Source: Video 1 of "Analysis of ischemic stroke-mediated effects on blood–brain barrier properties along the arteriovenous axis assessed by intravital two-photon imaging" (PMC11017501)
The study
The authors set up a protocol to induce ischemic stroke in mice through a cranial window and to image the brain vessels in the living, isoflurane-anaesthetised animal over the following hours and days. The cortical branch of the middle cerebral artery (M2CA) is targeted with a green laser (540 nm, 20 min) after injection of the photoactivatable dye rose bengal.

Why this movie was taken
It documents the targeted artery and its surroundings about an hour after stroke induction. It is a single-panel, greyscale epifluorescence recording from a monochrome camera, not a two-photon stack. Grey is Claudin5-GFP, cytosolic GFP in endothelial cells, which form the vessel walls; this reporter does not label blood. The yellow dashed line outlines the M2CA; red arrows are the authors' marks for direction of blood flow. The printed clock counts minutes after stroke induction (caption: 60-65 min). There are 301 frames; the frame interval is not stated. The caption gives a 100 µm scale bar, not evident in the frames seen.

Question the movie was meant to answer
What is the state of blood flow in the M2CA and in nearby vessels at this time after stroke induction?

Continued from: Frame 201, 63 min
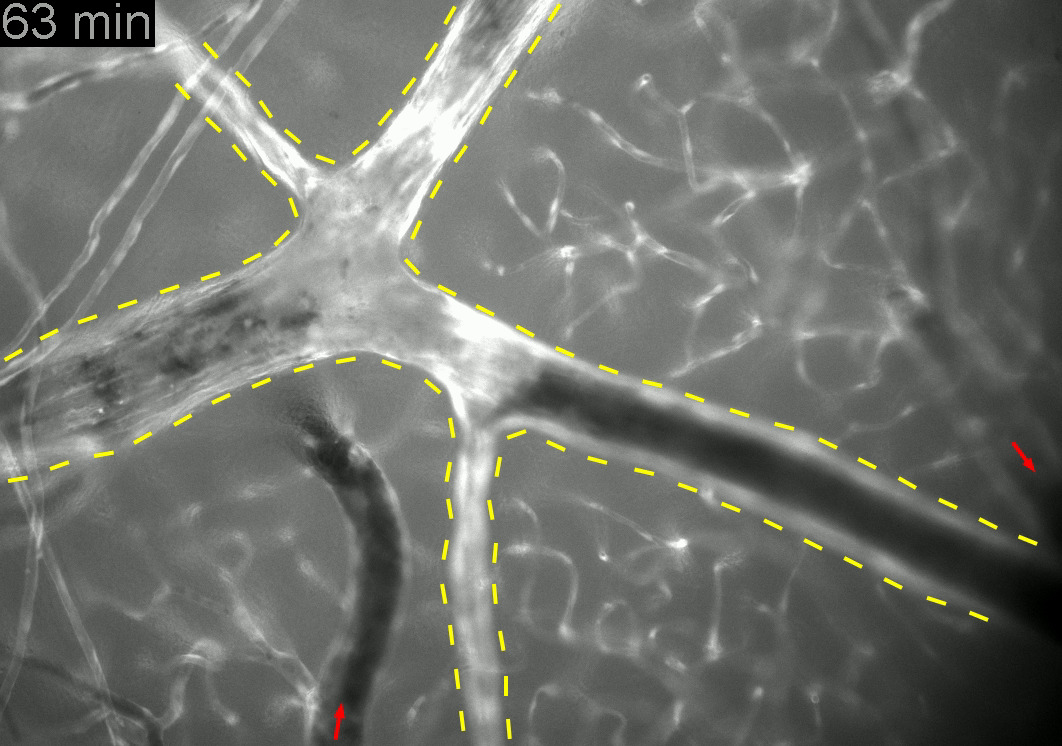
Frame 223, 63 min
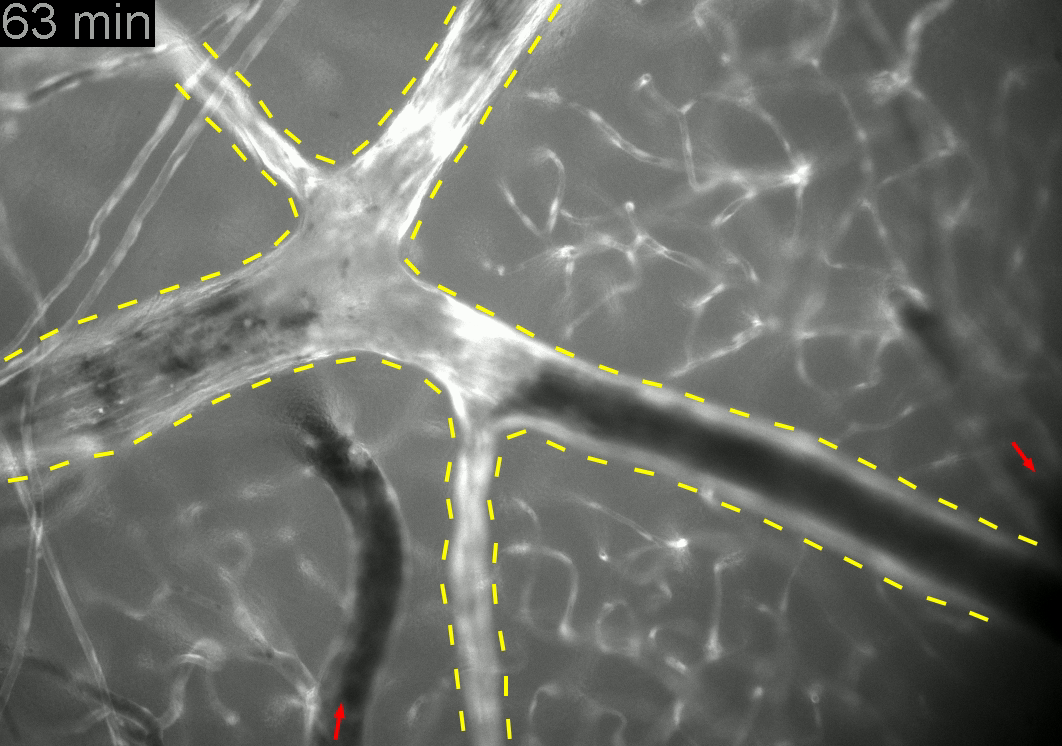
Red cells keep passing through the slender vessel beyond the capillary bed, and its near-loss of darkness proves momentary. The dark spot is back one frame, about a second, later with a column leading from it toward the arrow; afterwards both flicker as denser and sparser blood goes by. These changes are too quick at this frame rate to give a direction within the vessel itself. Direction is clearer in its inflows: streaks travel down the faint vessel from higher on that side and along a capillary leading to the spot, both toward the slender vessel. Blood converging here and leaving along the arrow supports the venule I proposed.

In the M2CA, the second bout of leakage has faded. Faint packets only crawl along the side branch away from the junction, and the tongue at its mouth is now almost gone, leaving the blunt end of the main column. The trunk's patches stay fixed, so the trunk and junction remain obstructed.

The curved vessel's column is darker than before and its mottling drifts only slowly toward the frayed end, as expected if red cells are more densely packed and flow has slowed.

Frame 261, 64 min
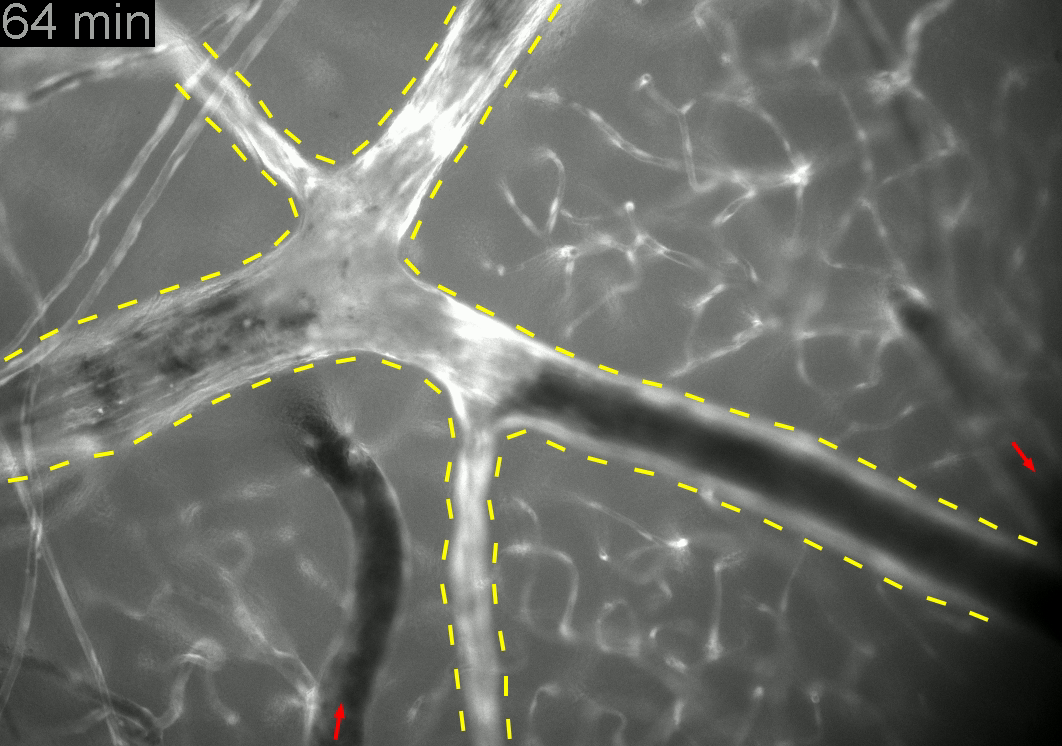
Flow in the M2CA's small side branch dies away again, while the slender vessel beyond the capillary bed still receives red cells in an uneven stream. In the side branch, faint packets advance a little farther from the junction and then almost stop. The tongue at its mouth stays pale and the trunk's patches remain fixed, so there is neither a new leak nor reopening of the trunk.

The slender vessel's dark spot persists for most of this interval but pales for a single frame on two occasions, recovering at once. Brief cell-poor gaps passing through would look like this. The column toward the arrow is about as diffuse at the end as at the start, so supply has neither failed nor clearly improved.

Farther up the same side, the faint vessel beside a bright GFP-labelled capillary junction carries a broad pale slug, with darker blood behind it, down to its confluence with the slender vessel. Plasma-rich and cell-rich blood therefore alternate in one of the inflows, which helps to explain the uneven filling downstream.

The curved vessel's red cells keep moving slowly toward its frayed end.

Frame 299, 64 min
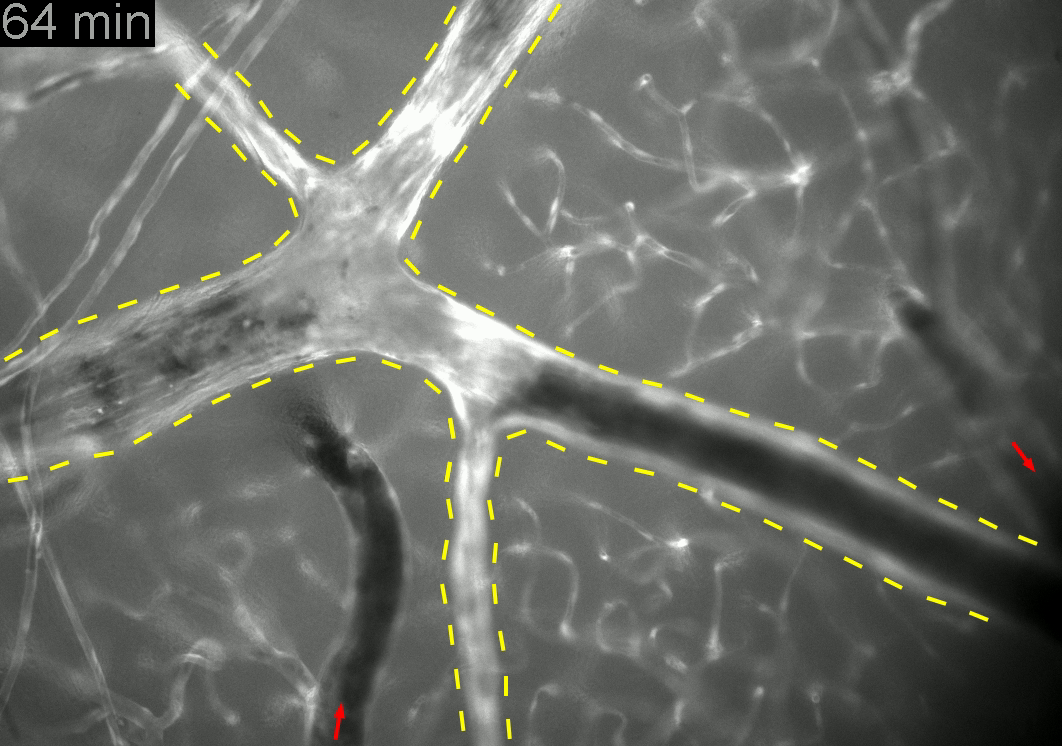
Red-cell supply probably shifts in opposite directions on the two sides of the blocked M2CA. In the slender vessel beyond the capillary bed, the stretch past the dark spot darkens modestly into a column reaching farther toward the arrow, and most of it lasts to the end. The faint vessel that joins it from higher on that side also stays visible.

The thin vessel on the far side of the curved vessel, which had held a dark core, instead clears within a few seconds. A boundary between dark and pale blood sweeps along it, starting from the end nearer the curved vessel, and the vessel then stays pale. Red cells have therefore been replaced by cell-poor plasma, probably because they no longer enter from its upstream end; such an orderly front is not a focus change. Supply seems to vary vessel by vessel, which points to local distribution more than to a general drop in blood pressure.

The curved vessel's mottling still drifts slowly toward the frayed end. In the M2CA, packets in the side branch are almost still, and the trunk's patches and the main column's blunt end stay fixed, so the block holds and the leak has stopped or nearly so.

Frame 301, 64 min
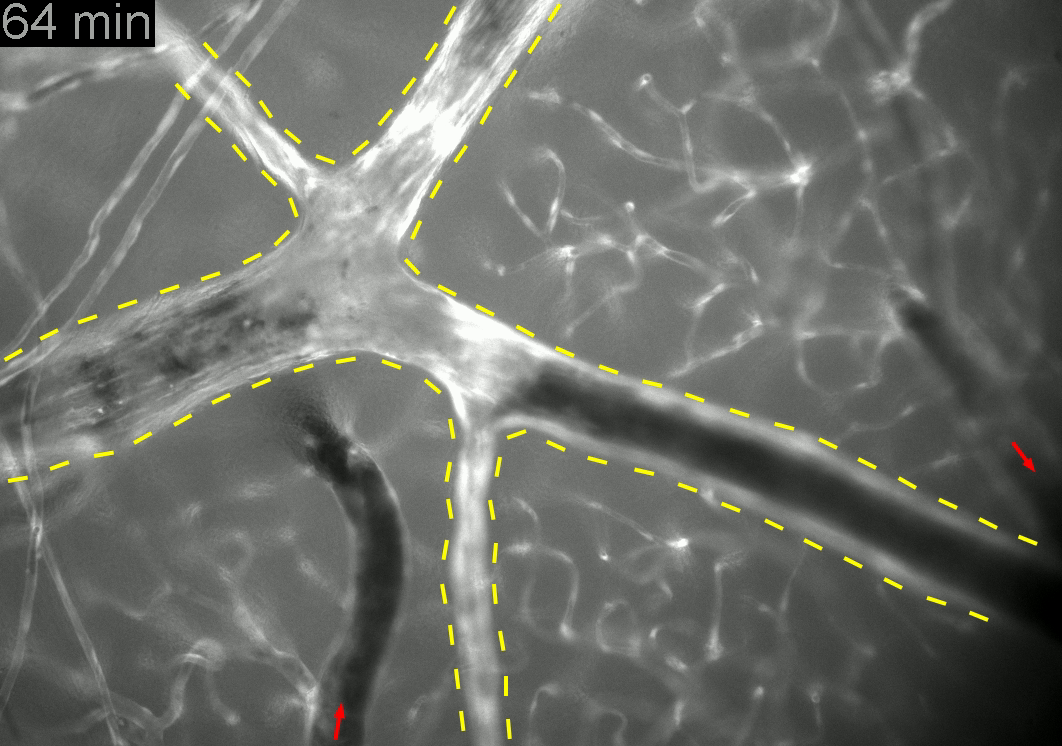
The system hardly changes over these last few frames, so the movie closes with the M2CA trunk and junction still blocked and the slender vessel beyond the capillary bed still holding red cells. That vessel's dark spot and the column leading toward the arrow both persist. Slight shifts in darkness along the column are close to frame-to-frame flicker, so they add no new evidence for a lull or a surge.

In the M2CA, the main red-cell column still ends near the junction as at 60 min, but its tongue at the side-branch mouth is gone, and the side branch is pale and almost still. Over nearly five minutes this fits a stable clot, probably platelets and fibrin with trapped red cells, although the clot itself is unlabelled, with a narrow passage at its edge through which red cells left the dark branch in bouts. The curved vessel's mottling, which travelled along its arrow, and the slender vessel's inflow indicate that blood still reaches nearby vessels, more slowly in the former and irregularly in the latter. Whether that supply keeps the tissue alive cannot be judged here.

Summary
The M2CA normally feeds the cortical surface and its penetrating arterioles; veins drain the tissue. Claudin5-GFP shows the endothelium, and red cells appear dark because haemoglobin absorbs light. From 60 to 64 min the M2CA's junction never fills with red cells, and the trunk's dark patches only creep away from the junction by about a twentieth of the trunk's width. This fits a stable clot, probably platelets and fibrin with trapped red cells, although neither platelets nor fibrin is labelled. The block is not complete everywhere. Dark packets move along the small side branch away from the junction, crawl from late in the 60th minute, run in a burst from early in 61 min to just after 62 min begins, stall, run again from late 62 to 63 min, and are almost still at 64 min. During the bursts the tongue at its mouth pales, and in the first the dark branch's contents clearly creep toward the junction.

The curved vessel beside the trunk carries red cells along its arrow, more slowly and more densely as time passes. The slender vessel beyond the capillary bed receives at least two converging inflows and flickers from second to second; around the turn from 62 to 63 min its streams rearrange lastingly. A thin vessel beyond the curved one loses its red cells within seconds at 64 min.

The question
The movie answers most of it. The M2CA trunk and junction are probably obstructed throughout, but the dark branch and small side branch retain a slow, intermittent flow: a red-cell plug crosses the side branch in roughly 10-15 seconds at 61 min. Nearby vessels still flow. In the curved vessel the direction can be read from moving mottling and agrees with the arrow; its trackable speed falls to less than half between 61 and 64 min. In the slender vessel direction rests on the arrow and on streaks entering from its tributaries. Absolute speeds need the scale bar, and perfusion of most capillaries cannot be read.

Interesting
1. Red cells leave the M2CA's dark branch in bouts through the side branch. The bouts are clear; their cause is not. If the trunk is the usual supply, this is reversed flow, perhaps from collaterals, as inferred after MCA occlusion in rats [PMC2890583]; otherwise it is a leak past the clot. Labelled red cells and platelets, with a view of the dark branch's far end before and after occlusion, would decide.

2. The curved vessel slows while its column darkens. Denser packing of red cells as pressure falls is possible; confidence is high in the slowing and moderate in the rise in red-cell density. Line scans with labelled plasma, arterial pressure and sham animals would test it.

3. Red-cell content changes vessel by vessel: the thin vessel clears behind a sharp front, while the slender vessel's merging streams shift without emptying. Local redistribution is likelier than one general change, but confidence is low because few vessels are in view. Simultaneous line scans, with vessels traced to their sources, would test it.

